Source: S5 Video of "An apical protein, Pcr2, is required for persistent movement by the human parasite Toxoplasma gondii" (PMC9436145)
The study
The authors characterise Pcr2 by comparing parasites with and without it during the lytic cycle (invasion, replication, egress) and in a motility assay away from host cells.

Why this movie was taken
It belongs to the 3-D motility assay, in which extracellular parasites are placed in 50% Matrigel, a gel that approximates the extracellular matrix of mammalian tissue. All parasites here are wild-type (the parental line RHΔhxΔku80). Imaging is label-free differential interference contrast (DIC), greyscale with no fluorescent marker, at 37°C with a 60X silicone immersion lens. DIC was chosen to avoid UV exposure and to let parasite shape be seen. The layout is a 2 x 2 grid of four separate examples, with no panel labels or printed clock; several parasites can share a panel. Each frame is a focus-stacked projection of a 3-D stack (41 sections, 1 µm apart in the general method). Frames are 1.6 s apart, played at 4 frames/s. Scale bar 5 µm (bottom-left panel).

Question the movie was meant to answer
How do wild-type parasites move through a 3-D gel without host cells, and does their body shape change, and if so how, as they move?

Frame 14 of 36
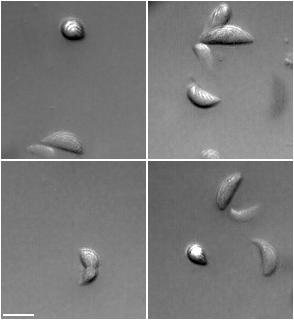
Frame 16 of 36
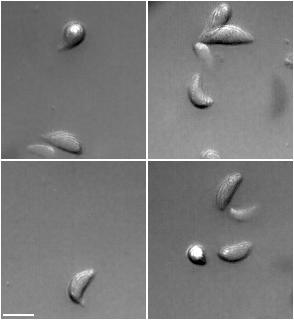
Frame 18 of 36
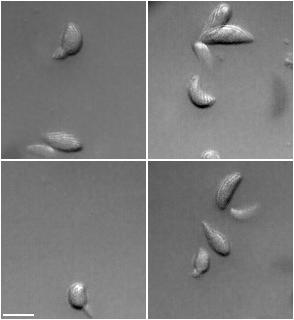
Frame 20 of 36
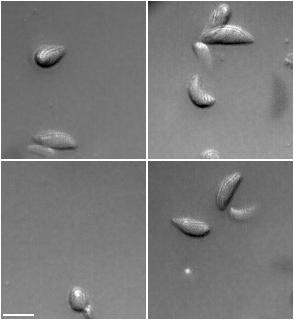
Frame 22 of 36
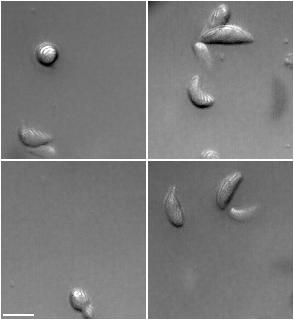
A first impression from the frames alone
Gliding looks like a two-stroke cycle: bent body with front ahead, then straight body with rear caught up. Seen: the body is curved or hooked in frames 14-15, 17, 19, 21 and 23-24, and a near-straight oval in frames 16, 18, 20, 22 and 25. In most bent frames the front has moved on; in the next frame the rear has closed on the bend. The alternation is nearly strict over about 18 s, with one cycle per roughly 3.2 s. Inference: front traction and rear release (or passage through a fixed adhesive ring) may alternate, giving an inchworm-like rhythm within gliding. The simpler alternative is a rigid crescent rolling, seen flank-on and then edge-on. The near-right-angle kink at frame 19 and the rear lag do not fit rolling alone. A period of two frames sits at the sampling limit, so the true rhythm could be faster.

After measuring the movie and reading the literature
Bend-and-straighten rhythm looks like a corkscrewing crescent
One Toxoplasma parasite gliding through gel looks bent, then straight, in alternate frames, but its bends face opposite sides in turn, which a crescent-shaped cell turning like a corkscrew would give; whether its front and rear also take turns moving cannot be decided from these flat, slow images.

What remains undecided: whether front and rear truly take turns. The tests needed, 3-D centrelines, a surface mark to show rotation, and faster volumes, cannot be run on this movie. No independent movie repeats the pattern.

The first reader saw one wild-type parasite alternate between bent and straight and suggested a pull-and-catch-up stroke. The alternation exists: bow exceeds 10% of length in frames 14, 15, 17, 19, 21, 23 and 24, and not in 16, 18, 20 and 22, against 0.6% scatter for an immobile neighbour. It was strict in 1 of 2 cells measured, and the 3.2 s rhythm is not statistically significant (p 0.73).

The reader did not score which side the body bends to. In this cell it switches at every one of 4 opportunities. With sign kept, one wave of 7.4 s fits well (R2 0.87, p 0.008), and the front's sideways swing has the same best period. The lower-left cell also shows a signed wave, 9.2 s (p 0.026). A crescent rotating on a corkscrew should do this, giving two bent and two straight views per turn. Rotation is inferred here, but is published for this motility.

Front and rear give a mixed answer. Their total speeds rise together (r 0.70), yet along the path they are uncorrelated (-0.28 to +0.28). By sign, 7 of 8 steps match the reader's account, front ahead while bending, rear ahead while straightening, though several differences are near marking error. In the lower-left cell front and rear move in phase (local path r 0.60, p 0.02). A simulated rigid helix matched the first cell's combination in about 1% of draws, with or without speed bursts. So rotation accounts for the switching bend, but something more, such as constriction, flexing or distortion during the stack, is needed.

Constriction is the documented candidate. The enlarged Fig 7A shows what appears to be frame 15 of this cell with an arrow at its neck, and the text reports constrictions and helical paths. PMC9839348, the nearest paper, found constrictions in 99 of 99 moving wild-type cells and faster motion after the ring passes midway.

S6 automated tracking gave 0 significant runs of 14. Two are these same cells; there it recovers similar periods, 4.8 and 6.1 frames, without significance (p 0.08, 0.40). Five of 14 runs had periods of 2.3-2.7 frames instead. The knockout supplies only one run, so no comparison is offered.

Conclusion for these two cells: real bends, probably known corkscrewing plus known constriction; a stroke is neither shown nor excluded.

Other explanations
1. Two-stroke movement (front leads while bending, rear catches up). For: 7 of 8 steps by sign; rear speed rises on straightening (r -0.65, p 0.023). Against: front speed does too (r -0.64, p 0.024); along-path r is not negative to any significant degree; in the lower-left cell front and rear move together (total r 0.81, p 0.0005; local path r 0.60, p 0.02). A stroke does not itself predict bends switching side. About 0.1.
2. Passage through a fixed ring. For: the paper's Fig 7A arrows the hook that matches our frame 15 as a constriction; PMC9839348 finds speed rises once the ring passes the cell midpoint. Against as sole cause: does not predict the side switch. As contributor about 0.6; sole cause about 0.05.
3. Active flexing timed with rotation. For: kinks at 15 and 19, unequal bends, rigid model failure. No direct test possible in projection. About 0.25 as a substantial part.
4. Stack skew: the cell moves 1-2 um per 1.6 s stack, so kinks (frame 19) could be distorted. About 0.15 for that frame; untested.
5. Aliasing of a faster turn: not excluded by 1.6 s sampling.

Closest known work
Nearest: PMC9839348 (opened). Same: 3-D Toxoplasma motility, constrictions fixed in the matrix in 99 of 99 WT cells at least once per body length, speed rising after the ring passes midway, rotation about the long axis. Different: no signed body-bend trace in the passages read; sharp bends and right-angle turns are described for MyoA knockouts, sharp bending for MIC2 knockouts.
PMC3906025 (opened). Same: left-handed corkscrew paths in Matrigel, velocity bursts on straighter path stretches. Different: tracks nuclei, so path rather than body curvature.
PMC11631758 (opened): actin-flow theory; forward motion with cell rotation.
PMC11934331 (opened, no matching passage). PMC4286792 (ookinete shape and motion; search opening only).
Pavlou 2020 on traction, spring and torque in helical migration: not found in two searches, not opened; seen only through PMC9839348.
What is left: side-switching body bend measured in 2 cells, a direct expectation of known rotation, hence not a new kind of finding.

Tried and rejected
Unsigned two-frame rhythm: not significant in 2 of 2 cells. My first reading that in-phase speeds rule out a stroke: withdrawn, since rigid-helix simulations do not fit either and the 7 of 8 sign count leans the other way. S6 automated bow: 0 of 14 significant, weak on two known cells. Signed bow versus S6 at wrong offsets gave r from -0.84 to 0.50. Lower-left episode switching not counted, because episodes there are defined by sign. Masks merged neighbours at 17-18; exclusion zones added, but widths at 18-19 show some leftover contamination. No evident repeated frames in S5 or S6.

